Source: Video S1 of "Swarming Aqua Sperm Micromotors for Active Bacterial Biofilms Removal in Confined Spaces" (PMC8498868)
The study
The authors take sperm from the testes of North African catfish (Clarias gariepinus), which they call Aqua Sperm micromotors or spermbots, and test them as small biological robots against bacterial biofilms on dishes and in tubing.

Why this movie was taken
It is part of the basic description of the sperm alone, with no biofilm mentioned. According to the methods for motility evaluation, 5 µl of sperm suspension is put on a glass slide, 50 µl of water is added, and the sample is filmed on a Nikon inverted microscope with a 100X objective and a monochrome camera. No stain or fluorescent marker is mentioned for this test. The frames shown have one panel, titled "Spermbots in water"; the sperm drawn at top left is an added cartoon, not part of the recording. Scale bar 10 µm. The two frames shown have no clock, the frame interval is not given, and it is not certain whether playback is in real time or at which frame water is added.

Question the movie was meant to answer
How do the sperm behave over time when water is added?

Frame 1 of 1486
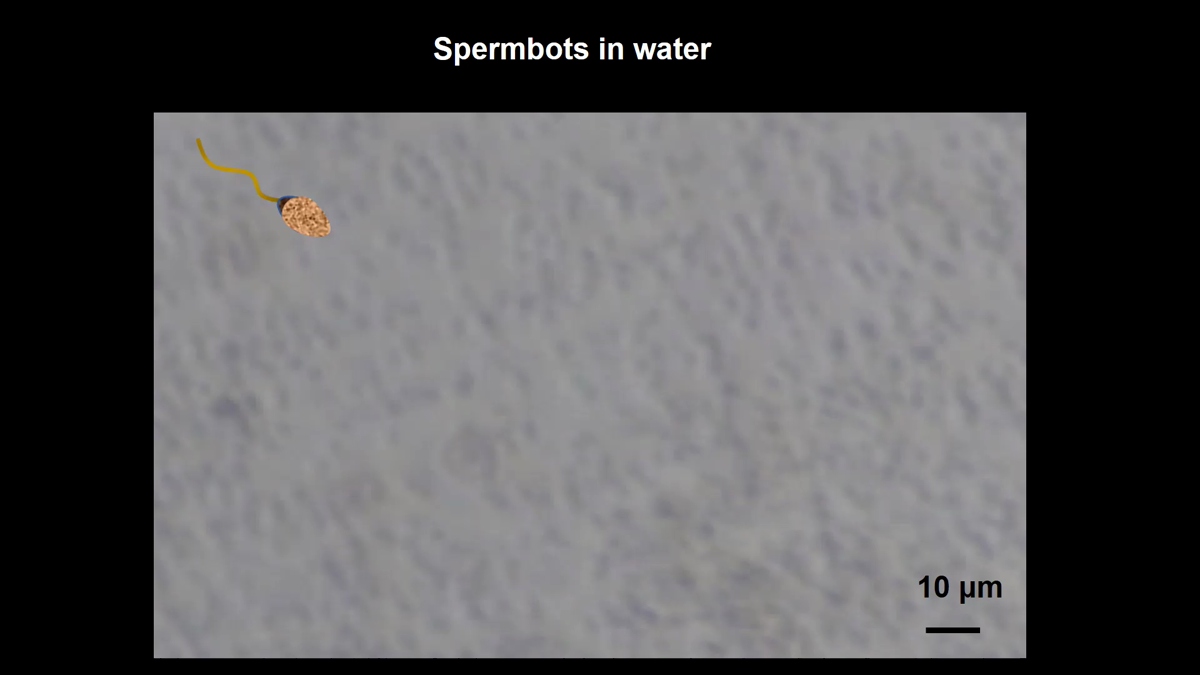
The system is a crowd of catfish sperm, cells built for external fertilization in fresh water. Each has a small head packed with DNA, a short midpiece with mitochondria, and a flagellum whose dynein motors burn ATP to bend the axoneme. In other freshwater fish, and in catfish work, sperm stay quiescent in the testis and seminal fluid largely because osmolality is high. Dilution into water drops it abruptly, and ion fluxes and membrane signalling then switch on the flagellum. That swim is typically brief, often about a minute or so, because ATP is spent faster than mitochondria replace it and the hypotonic water swells and damages the cell. The movie probes that sequence of activation, swimming and decline.

Here the sperm are densely crowded: the many small dark bodies, about 2–4 µm across, fit sperm heads. Flagella are not resolved, so nothing can be said about their beat. A few fainter, rounder bodies near 10 µm could be other testicular or blood cells, or out-of-focus clumps. Many heads look elongated along a similar slant, which could reflect swimming blur, fluid flow or poor focus. One frame cannot separate these, so whether the sperm are already activated remains open.

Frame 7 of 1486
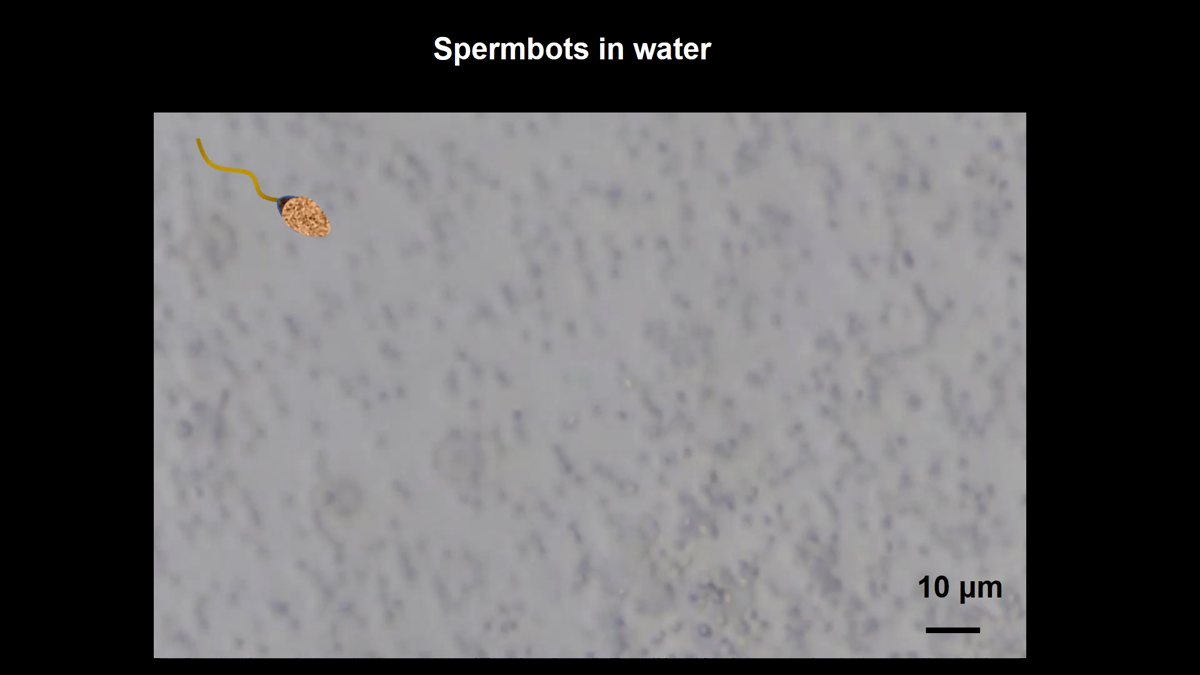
The sperm are a dense, largely quiescent suspension: nothing in these few frames looks like a switch into swimming. The heads now resolve as separate dots and short rods because focus improves, so the apparent thinning of the crowd need not mean cells have left. Once they resolve, from frame 4 to 7, heads in every part of the field keep their neighbours and shift together by under 1 µm. Beating flagella would scatter them.

The larger round cells move by only about 2–3 µm over the whole interval, much as the heads do, and a curved strand of small bodies near the right edge keeps its shape. This points to gentle shared drift, with perhaps some material stuck to the glass or tangled together. Part of the common slant noted earlier was probably blur, as many heads now look round, particularly in the crowded patch at lower right. Flagella are still unresolved, so weak beating in place cannot be excluded. High osmolality probably still holds these cells quiet, as it does in other Clarias sperm [PMC5955499].

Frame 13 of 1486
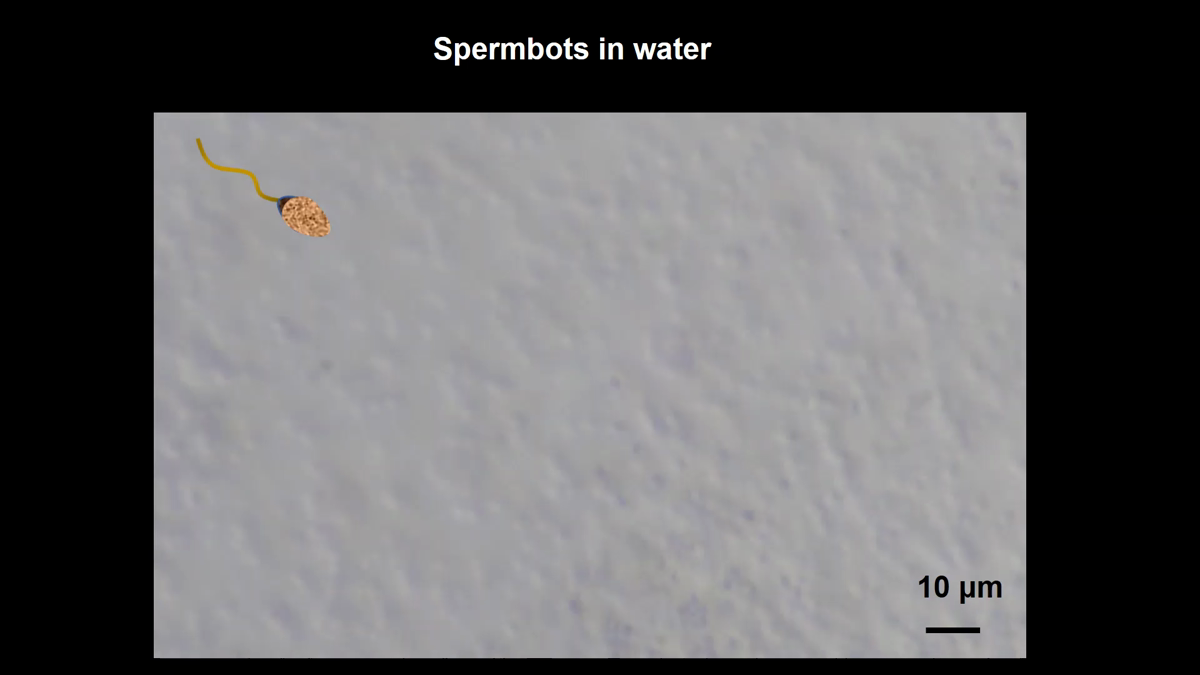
The sperm have not visibly switched state. Nearly all heads fade together within six frames, and the larger round cells are lost along with them, so the suspension has most likely moved out of the focal plane. Osmotic lysis would be expected to hit cells one by one, with the hypotonic swelling coming first, and neither is seen. Swimming away would not remove large round cells and sperm at the same moment. The curved strand fades roughly where it lay rather than being carried off, so mass washout is also unlikely.

The remaining heads blur into streaks that share one slant, steep at first and then more oblique. Independently swimming sperm should point in many directions, so this favours a common cause such as defocus, slide movement or fluid disturbance. Beneath the blur the pattern of heads stays recognizable from view to view and shifts by only about half a micrometre, so the sperm are probably still quiescent. Water arriving could disturb the drop this way, but its addition is not visible.

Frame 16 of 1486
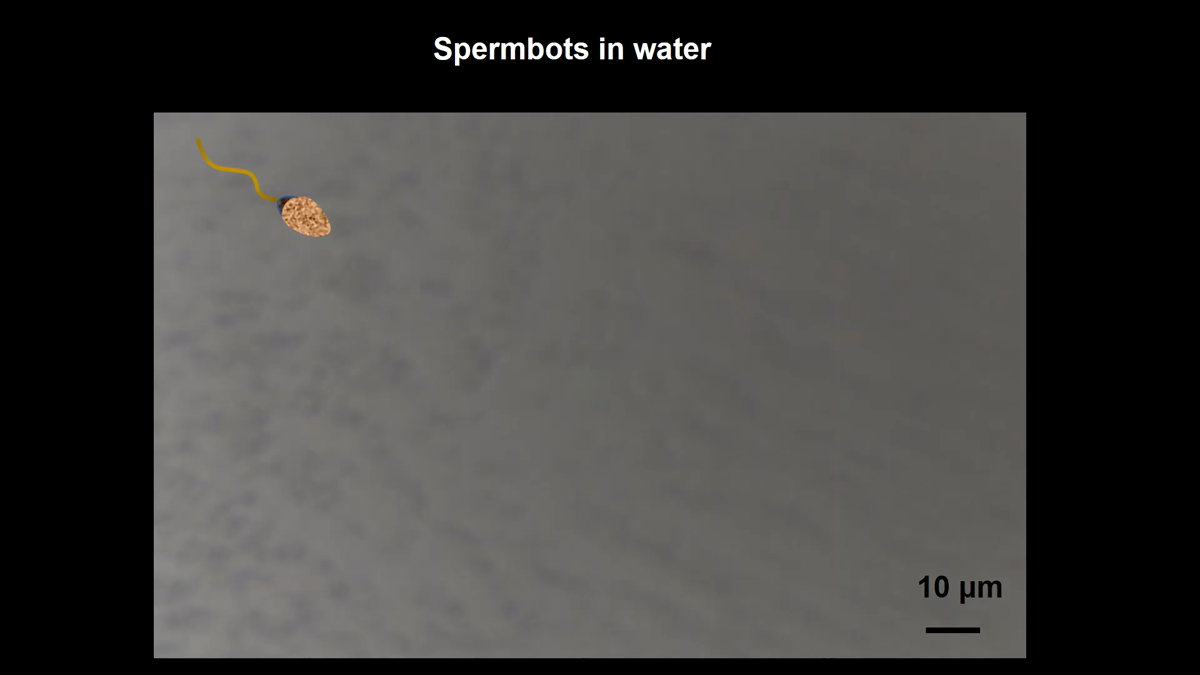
The sperm are caught in an abrupt disturbance of the whole preparation, and no swimming response can be read. Within three frames the field darkens, most strongly toward the right, while sperm heads on the left appear as blurred dark bodies in an arrangement that no longer matches the one before. Sperm could not dim a whole field so abruptly, nor rearrange everywhere at once; something entering the light path while the slide or fluid moved would do both. A pipette bringing water is one guess, but a hand or a stage movement would look the same, and no water is seen.

The heads on the left argue against wholesale lysis; on the right, shading and blur hide the cells, so their loss there is not evidence of death or departure. Lower down, bodies stretch into long oblique streaks, and the slant differs from place to place. Curving flow, defocus or both could do this. If water were mixing in, osmolality should now be falling around the cells, the expected trigger for flagellar beating, but no independent swimming tracks can be distinguished.

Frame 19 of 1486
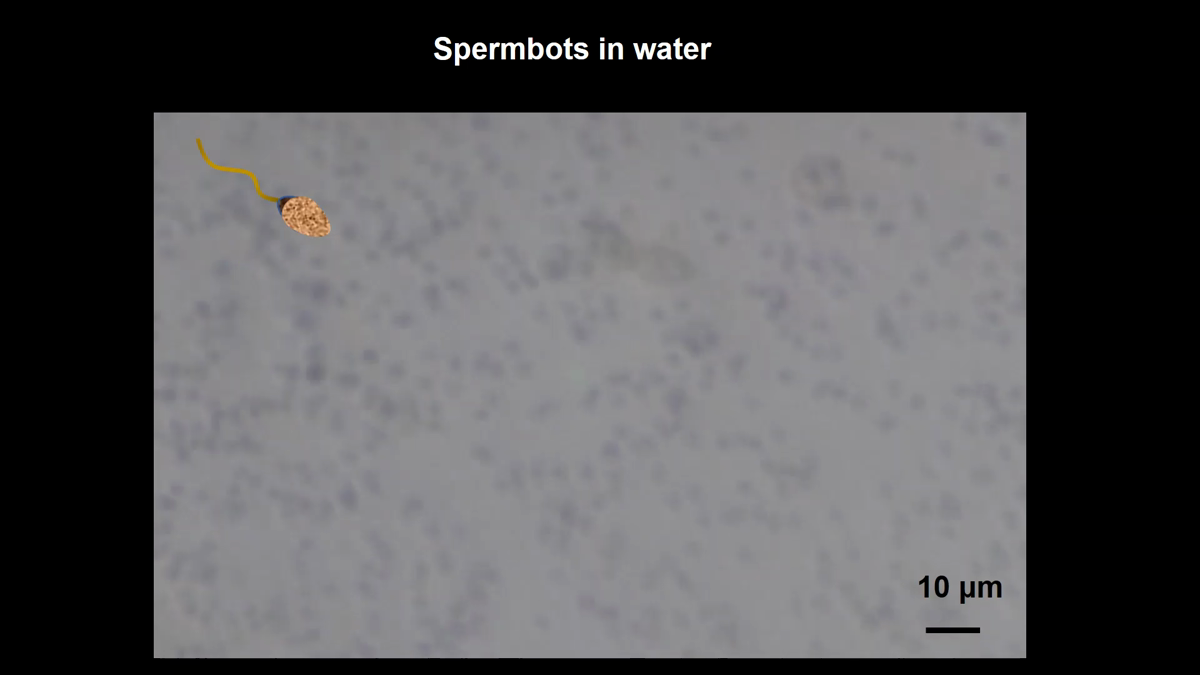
The sperm come out of the disturbance as intact-looking cells, with no sign yet of mass swimming. Within three frames the field brightens and heads are seen throughout. Their arrangement and the larger cells among them do not match those before the shadow, so the layer was probably moved to a different area, and these need not be the same sperm. Brief dimming still fits a pipette or drop crossing the light path, but does not prove water arrived.

The long slanted streaks give way to mostly compact heads about 2–3 µm across, so the streaks probably came from shared movement or defocus, not swimming. Small groups on the right keep their form at the end of the interval, which argues against fast swimming there, though the unknown frame interval limits this. Heads show no obvious swelling, but blur would hide a small change.

The methods' 5 µl in 50 µl would dilute sperm about elevenfold if fully mixed. The still-crowded field may mean that water has not been added, that mixing is incomplete or that cells have settled near the glass.

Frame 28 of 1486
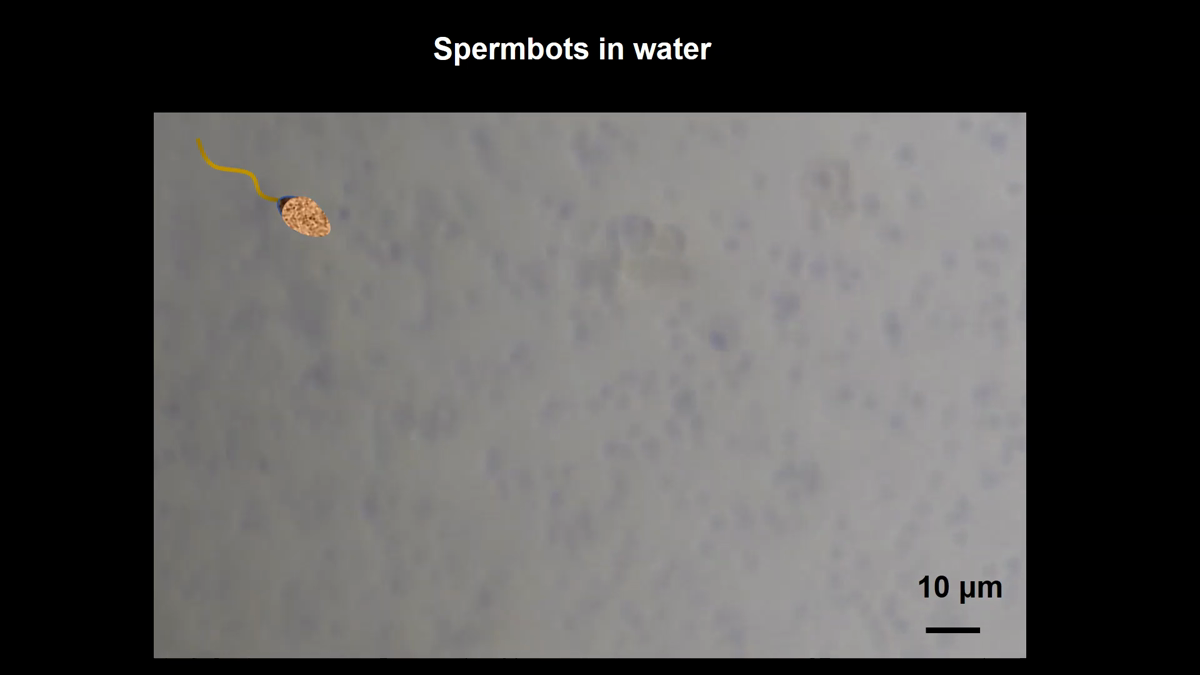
The sperm stay in place as a quiet layer, with no sign that some are breaking loose to swim. From one view to the next, heads keep their neighbours over most of the field and drift together by well under 1 µm per three frames, as do the larger cells. Beating flagella would break this pattern within a few views.

On the left, heads first sharpen into a dense crowd, then soften and lose contrast as shading deepens there, and many single heads become too faint to see. A dark clump, a pair of heads and a group of rounder cells remain visible, probably because denser bodies withstand poor contrast better. Several bodies smear along a similar direction, which fits defocus or gentle flow. None of this is evidence of lysis or departure.

A second dimming from the opposite side makes the earlier shadow a less certain marker of water arrival. If water is mixing in, falling osmolality has not yet started visible swimming.

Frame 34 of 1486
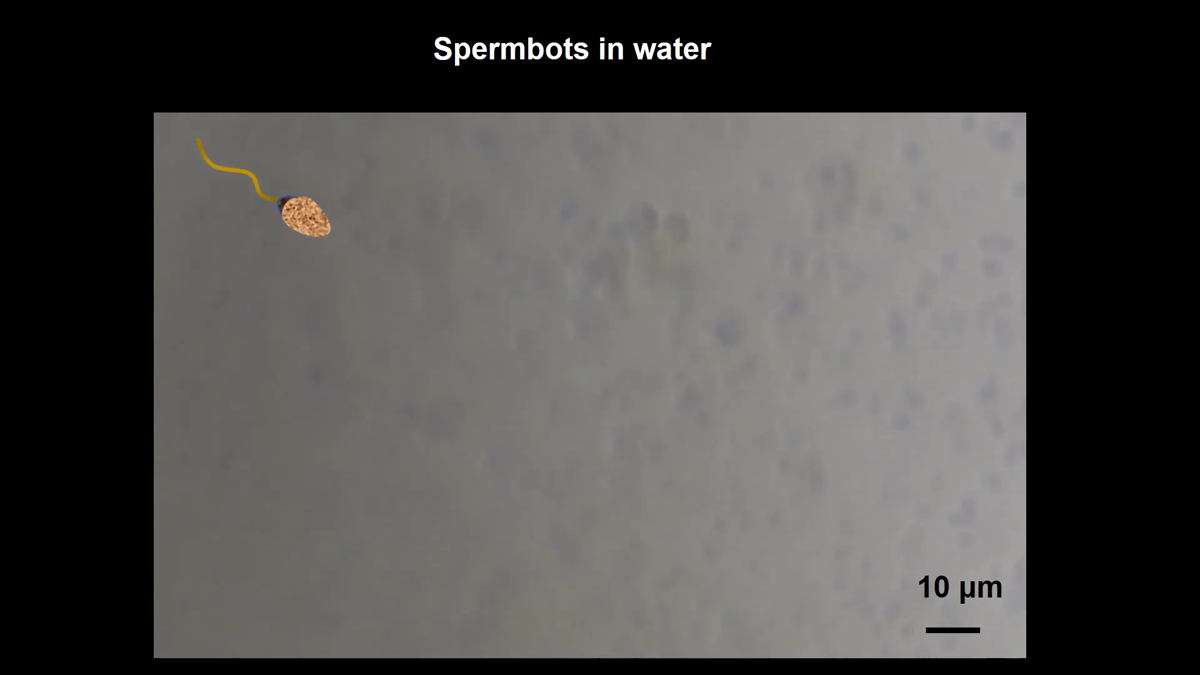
The sperm show no clear swimming response here; most of the layer is staying put while shadow and defocus hide it. Heads on the left fade progressively as the shading deepens, and even the clump that stayed visible earlier grows faint in place, as poor contrast would cause.

On the right, recognizable heads and the larger round cells shift together by only about 1 µm, mostly the same way. This fits slight drift of the slide or fluid better than independently beating flagella, which would scatter neighbours in different directions.

One compact head near the centre broadens from roughly 4 to 5–6 µm. Hypotonic swelling could enlarge a cell, but its softening outline makes defocus more likely. If water is entering, its osmotic effect is not yet readable: the visible sperm show neither dispersal nor lysis, and their flagella remain unresolved.

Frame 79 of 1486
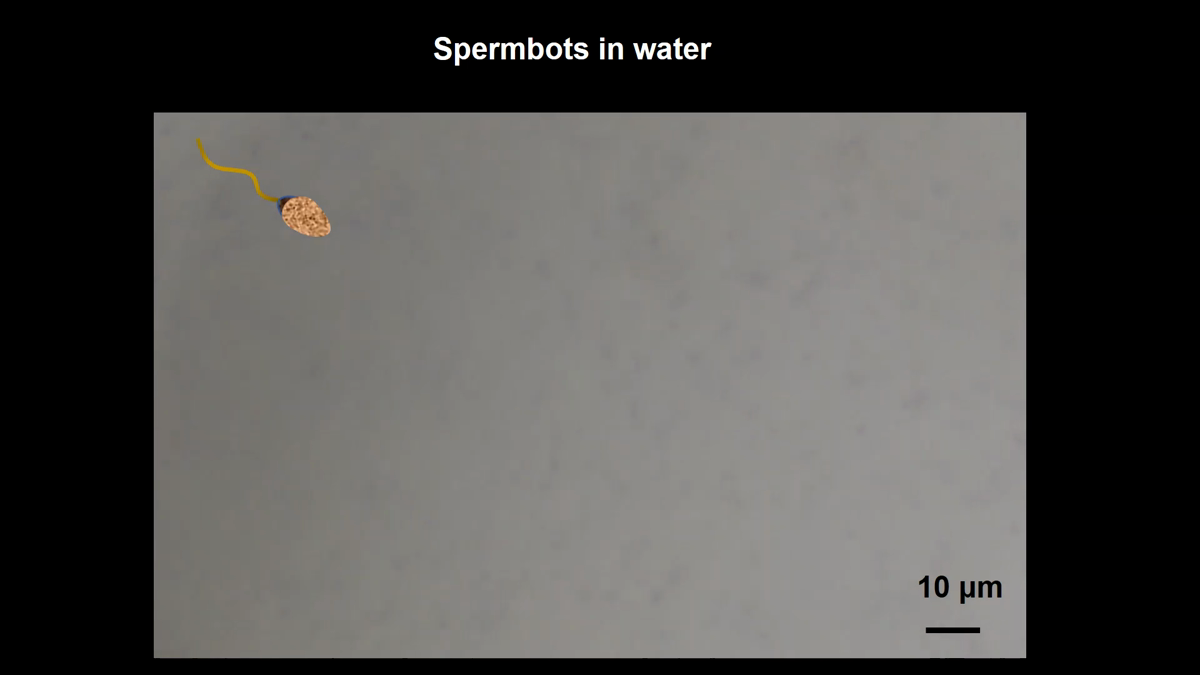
The sperm layer has gone from view, most likely because it left the focal plane, perhaps with some cells diluted away. Between frames 34 and 49, heads and larger round cells soften and fade together, nearly in place at first. Lysis or swimming should instead remove cells one by one or scatter them. Shadow alone no longer explains the loss: by frame 79 the light is more even and the left has brightened, yet the heads have not returned as they did after the earlier dimming. A larger body at upper right persists as a faint smudge in nearly the same place, so not everything was washed away.

From frame 57 onward, sparse faint bodies occupy mostly different positions in successive views. These could be free sperm passing through the focal plane, carried by flow or swimming, but contrast is too low to follow any one. Added water could thicken the drop, lift cells and dilute them while lowering osmolality; that is a guess, and flagellar activation remains unshown.

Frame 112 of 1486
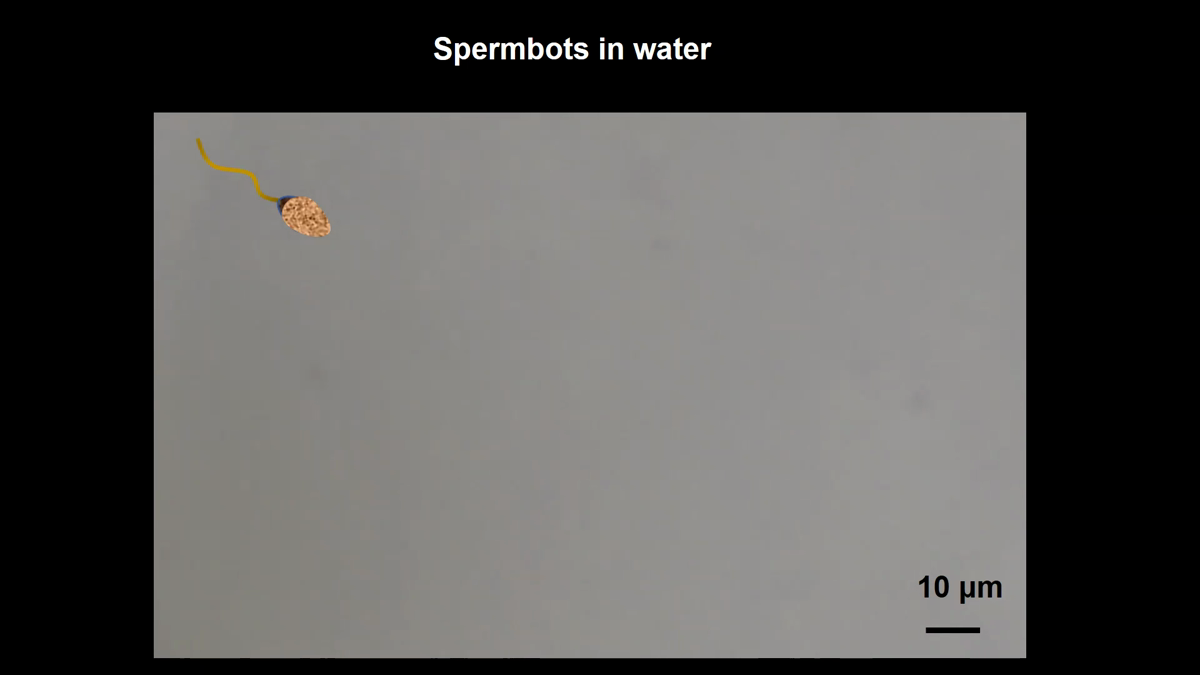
The sperm show no readable response here; the few still faintly detectable slip further out of view, so this stretch says little about activation. Weak bodies, mostly on the right, linger until about frame 101, then nearly all fade by frame 107, including the larger smudge at upper right. Such a shared loss again fits cells leaving the focal plane, or being diluted out of it, better than lysis or each sperm swimming off. The lighting evens out as they fade, so shadow is not hiding them.

A few smudges, such as one left of centre, hold their position through most of the interval. Sperm swimming freely or carried by flow would not do this; they may be cells stuck to the glass, or dirt in the optics, so they should not be counted as quiescent sperm.

If water has been added, the sperm could already be spending their limited ATP on swimming outside the focal plane. That is a guess: no heads can be tracked and no flagella are seen, so the near-empty view is not evidence of immobility or death.

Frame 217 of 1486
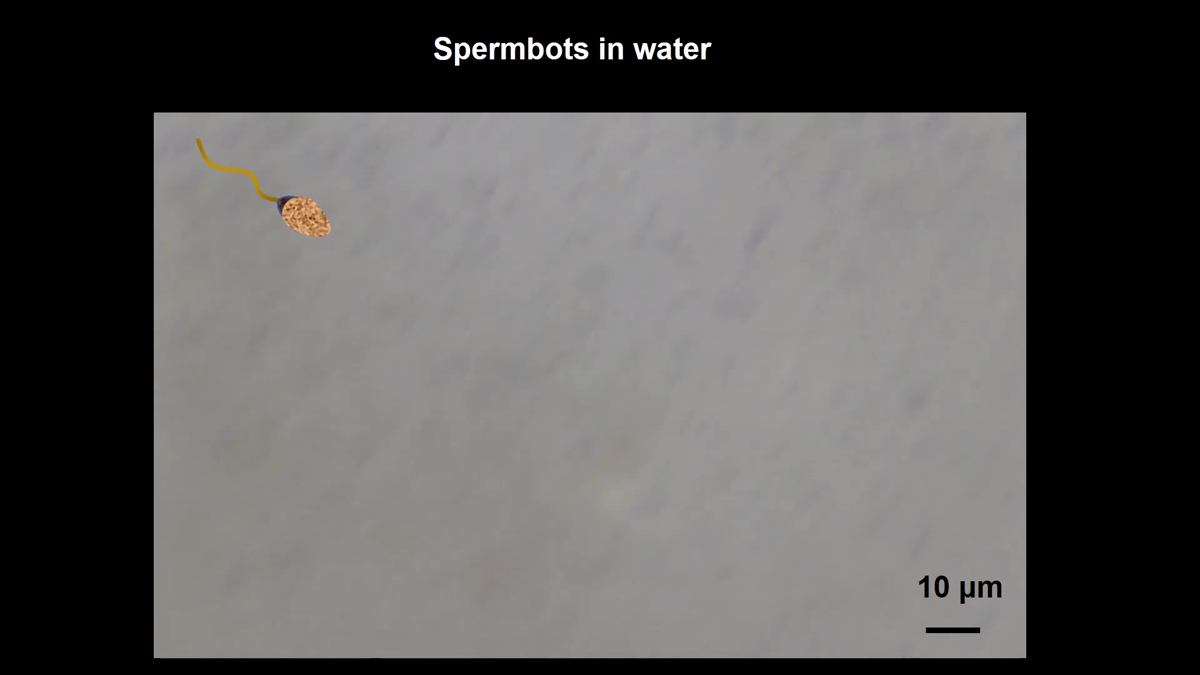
The sperm come back as a dense population of intact, quiet cells, so the near-empty view was mainly a loss of focus, and my suggestion of substantial dilution now looks weaker, unless the slide was moved to a new area. From frame 147 to 199 compact heads about 2–3 µm across sharpen progressively, first near the top. Bright spots then appear among the dark heads, probably sperm at other depths.

A larger body, perhaps another testicular cell or debris, sharpens nearby and drifts only about 6 µm. Heads keep their neighbours from view to view and, in the clearest places, over twelve frames, while drifting together by about 1–3 µm. Vigorous swimming would scatter them, so these sperm are carried rather than self-propelled, though weak beating cannot be excluded.

Between frames 211 and 214 every part of the field shifts the same way by about 15 µm, and by 217 the heads blur into streaks sharing that slant. The slide, or the whole fluid, is being moved. There is no obvious swelling or lysis, and activation remains unshown.

